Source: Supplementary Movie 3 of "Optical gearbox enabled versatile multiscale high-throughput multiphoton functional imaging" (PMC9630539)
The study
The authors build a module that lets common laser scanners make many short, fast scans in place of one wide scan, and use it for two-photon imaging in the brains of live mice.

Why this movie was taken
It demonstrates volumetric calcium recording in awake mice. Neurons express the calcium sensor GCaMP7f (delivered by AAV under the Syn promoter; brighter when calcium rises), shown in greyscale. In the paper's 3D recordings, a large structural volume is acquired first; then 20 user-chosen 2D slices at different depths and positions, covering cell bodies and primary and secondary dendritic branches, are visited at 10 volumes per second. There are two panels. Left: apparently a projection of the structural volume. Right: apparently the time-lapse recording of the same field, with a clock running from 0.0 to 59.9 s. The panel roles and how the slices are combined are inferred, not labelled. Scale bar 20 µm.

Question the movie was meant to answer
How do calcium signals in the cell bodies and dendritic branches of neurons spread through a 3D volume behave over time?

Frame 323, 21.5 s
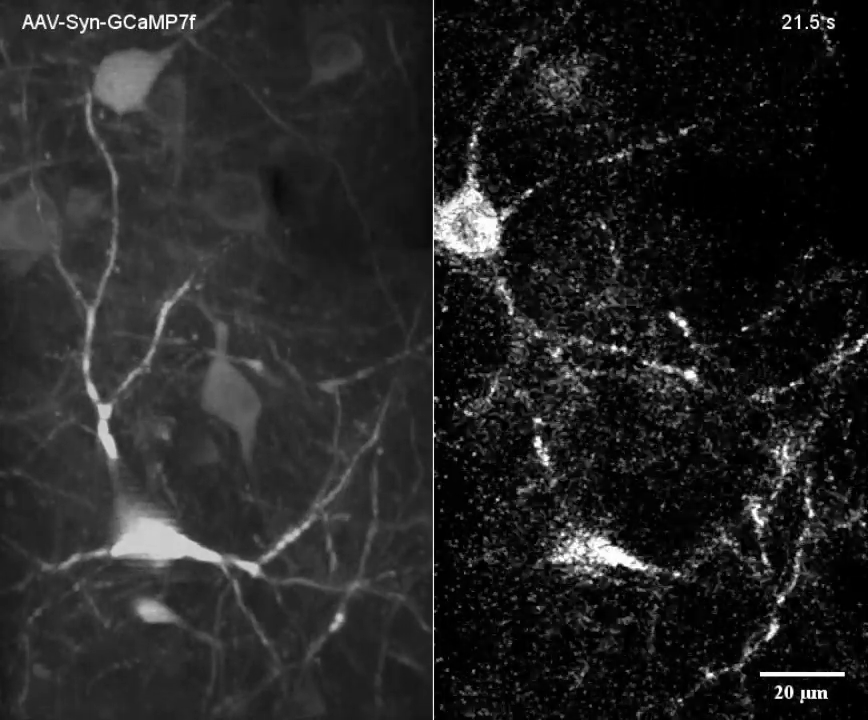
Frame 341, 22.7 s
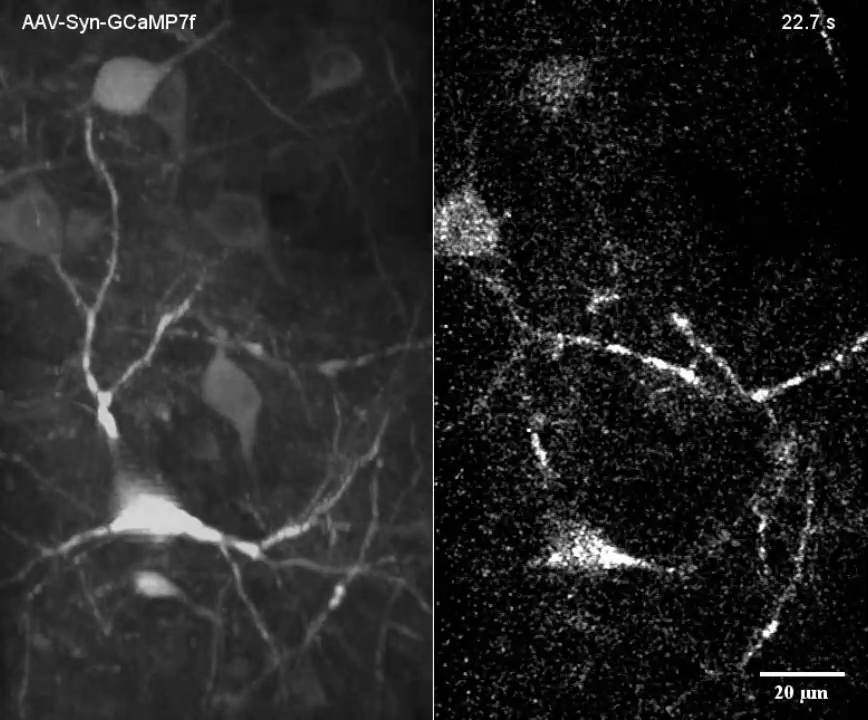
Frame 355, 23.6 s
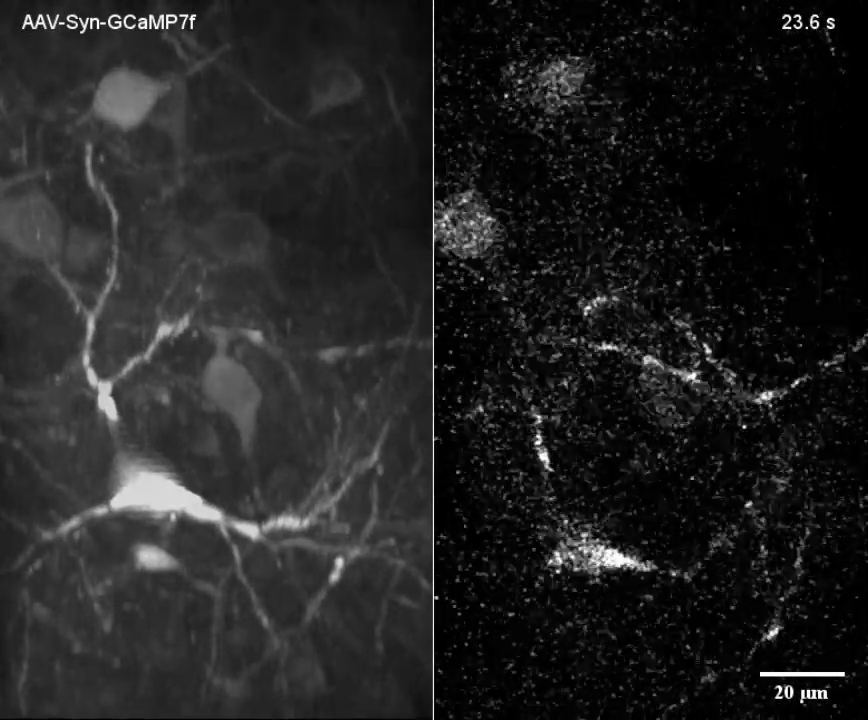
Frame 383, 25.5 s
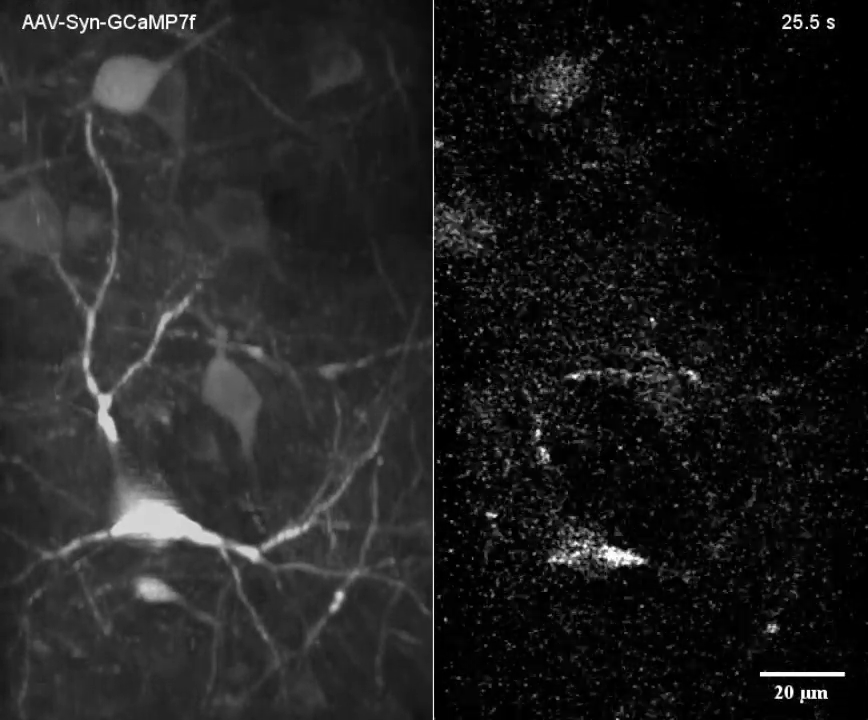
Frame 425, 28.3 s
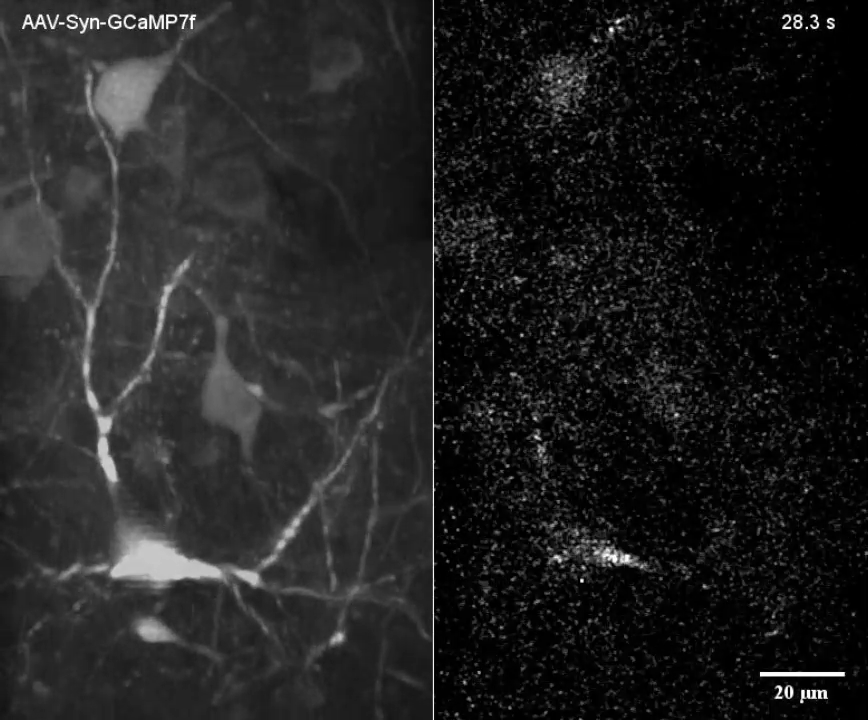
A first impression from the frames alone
Calcium peaks progressively later along an apparent path leading away from the second neuron's soma. Frames and notes: the soma peaks at 21.5 s and its thin dendrites fade soon after, yet the process that appears to continue its descending dendrite, and the fork beyond, brighten until about 22.4 s. Established: back-propagating spikes would cross this distance in milliseconds and thin processes normally clear faster, so a late distal peak is not simple back-propagation. Inference: options are a slower internal calcium-release wave, distal dendritic spikes with continued entry, or a second cell's neurites recruited later.

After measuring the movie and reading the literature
Late-peaking branches probably belong to another neuron
What looks like a slow calcium wave leaving one nerve cell is more probably two cells firing about a quarter of a second apart with branches that overlap in the flattened 3D movie: the one other time the first cell fired, its signal stopped where the supposed continuation begins.

What could not be tested comes first. The join between the second neuron's dendrite and the late process is hidden under a bright branch of the first neuron, so the two were not seen to be separate in 3D. The case rests on one large burst and one smaller repeat in one field.

The delay itself is real. At about 21 s the second soma and its clear dendrites peak at 21.3-21.5 s, while the process and fork start 0.1-0.3 s later and peak at 22.0-22.8 s. The tissue is still in plane and a resting soma keeps its brightness.

One cell or two? The sharpest test is the second soma's only other event, at 46.7 s, a quarter as strong. Its upward and side dendrites follow in proportion, 2 of 2. Along the traced path the signal runs on to 34 um and then stops: from 36 to 117 um the response is 0.003-0.007 of the big one, against an expected 0.25. In the big burst the time course also switches near that point, from mixed to mostly late.

Beyond the switch, timing has no trend with distance from the second soma. It is slowest near 76 um and quicker on both sides, p=0.007 after scanning for the centre; the left fork arm, left out of that choice, also gets slower toward the same region. By parallax the process dives to the bottom of the volume there, and the fork's right arm climbs out of it. A diffuse patch lights up late at that spot. I infer, without having seen it, a cell body or thick trunk just below.

Some results go the other way. Left basal branches close to the second soma also stayed silent at 46.7 s, so its own branches may fail in weak events. The process shows no clear taper. On the approach segment alone, timing does get later with distance. I therefore keep about 7% for one neuron with branch-specific spikes and 2% for a store-release wave.

Neighbouring cells firing within a fraction of a second is ordinary, and overlap in projections is a known ambiguity.

A side point for the authors: Fig. 3d marks a transient at about 21.8 s on the first neuron's secondary but not primary branches, attributed to negative regulation. In the movie the rise on those branches is strongest where other neurites cross. That could explain much of it, but small rises elsewhere and in the soma remain, and the authors may have measured single slices. Per-slice traces would settle both questions. Movie 2 shows other fields and cannot test this.

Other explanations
(a) Slow store-release wave from the second soma, about 2%. For: later peaks, and later with distance on the approach segment (+0.60). Against: timing reverses beyond 76 um, the left fork tip leads its root, nothing past 36 um at 46.7 s. No store block, so not formally tested.

(b) Same neuron with branch-specific dendritic spikes or plateau beyond the join, and failure in the weak event, about 7%. For: join unresolved; the basal-left branch also failed at 46.7 s. Against: late set deepens to and is slowest at a separate point 76 um away.

(c) Axial motion bringing neurites into the slices, about 2% as the whole cause. For: the inner left fork arm and the hook jump within one sample at 21.87 s, so those two may be affected. Against: stable in-plane positions and resting soma.

(d) Display clipping or slice timing, about 1%: volumes take 0.1 s and ROI baselines are above zero.

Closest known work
Nearest opened: PMC13328388 (passages): two-photon dual-view projection imaging; states that 2D projections are ambiguous where structures overlap, and reports dendritic Ca2+ delays of about 24-77 um/s after glutamate uncaging. Same: the overlap problem, and real slow delays exist. Differs: stimulated neuron, two views. Left as new here: only a worked example in one published movie, no new biology.

PMC9630539 (source, opened at passages): same recording; discusses only the first neuron.

PMC9640570 (opened at passages): PV interneuron dendritic spikes in vivo spread faster than about 6.6 um/ms, too fast for a 1 s lag.

PMC4107854 (opened at passages): diameter affects dendritic calcium amplitude and decay; modelling.

Abstract openings only, not opened: PMC6045568 (model of store-driven dendritic waves), PMC5823956 (FISSA) and PMC8815790 (TUnCaT), on contamination of calcium traces by neighbours.

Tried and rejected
Per-segment onset and peak times gave no monotonic order, so no speed is quoted. First motion check failed on a function argument and was rerun. Process width: FWHM 1.7-2.4 um with no clear taper, which fails to support a thick end at the bulb. Whole-recording correlations outside the event: fork and bulb 0.74-0.86 with each other, 0.52-0.54 with the second soma; the window kept the event's tail, so not used, though it does not show independence. The 160 um slice in Fig. 3c is too small to show a soma below the fork. Parallax is unreliable where the first neuron's branches cross, including the join.

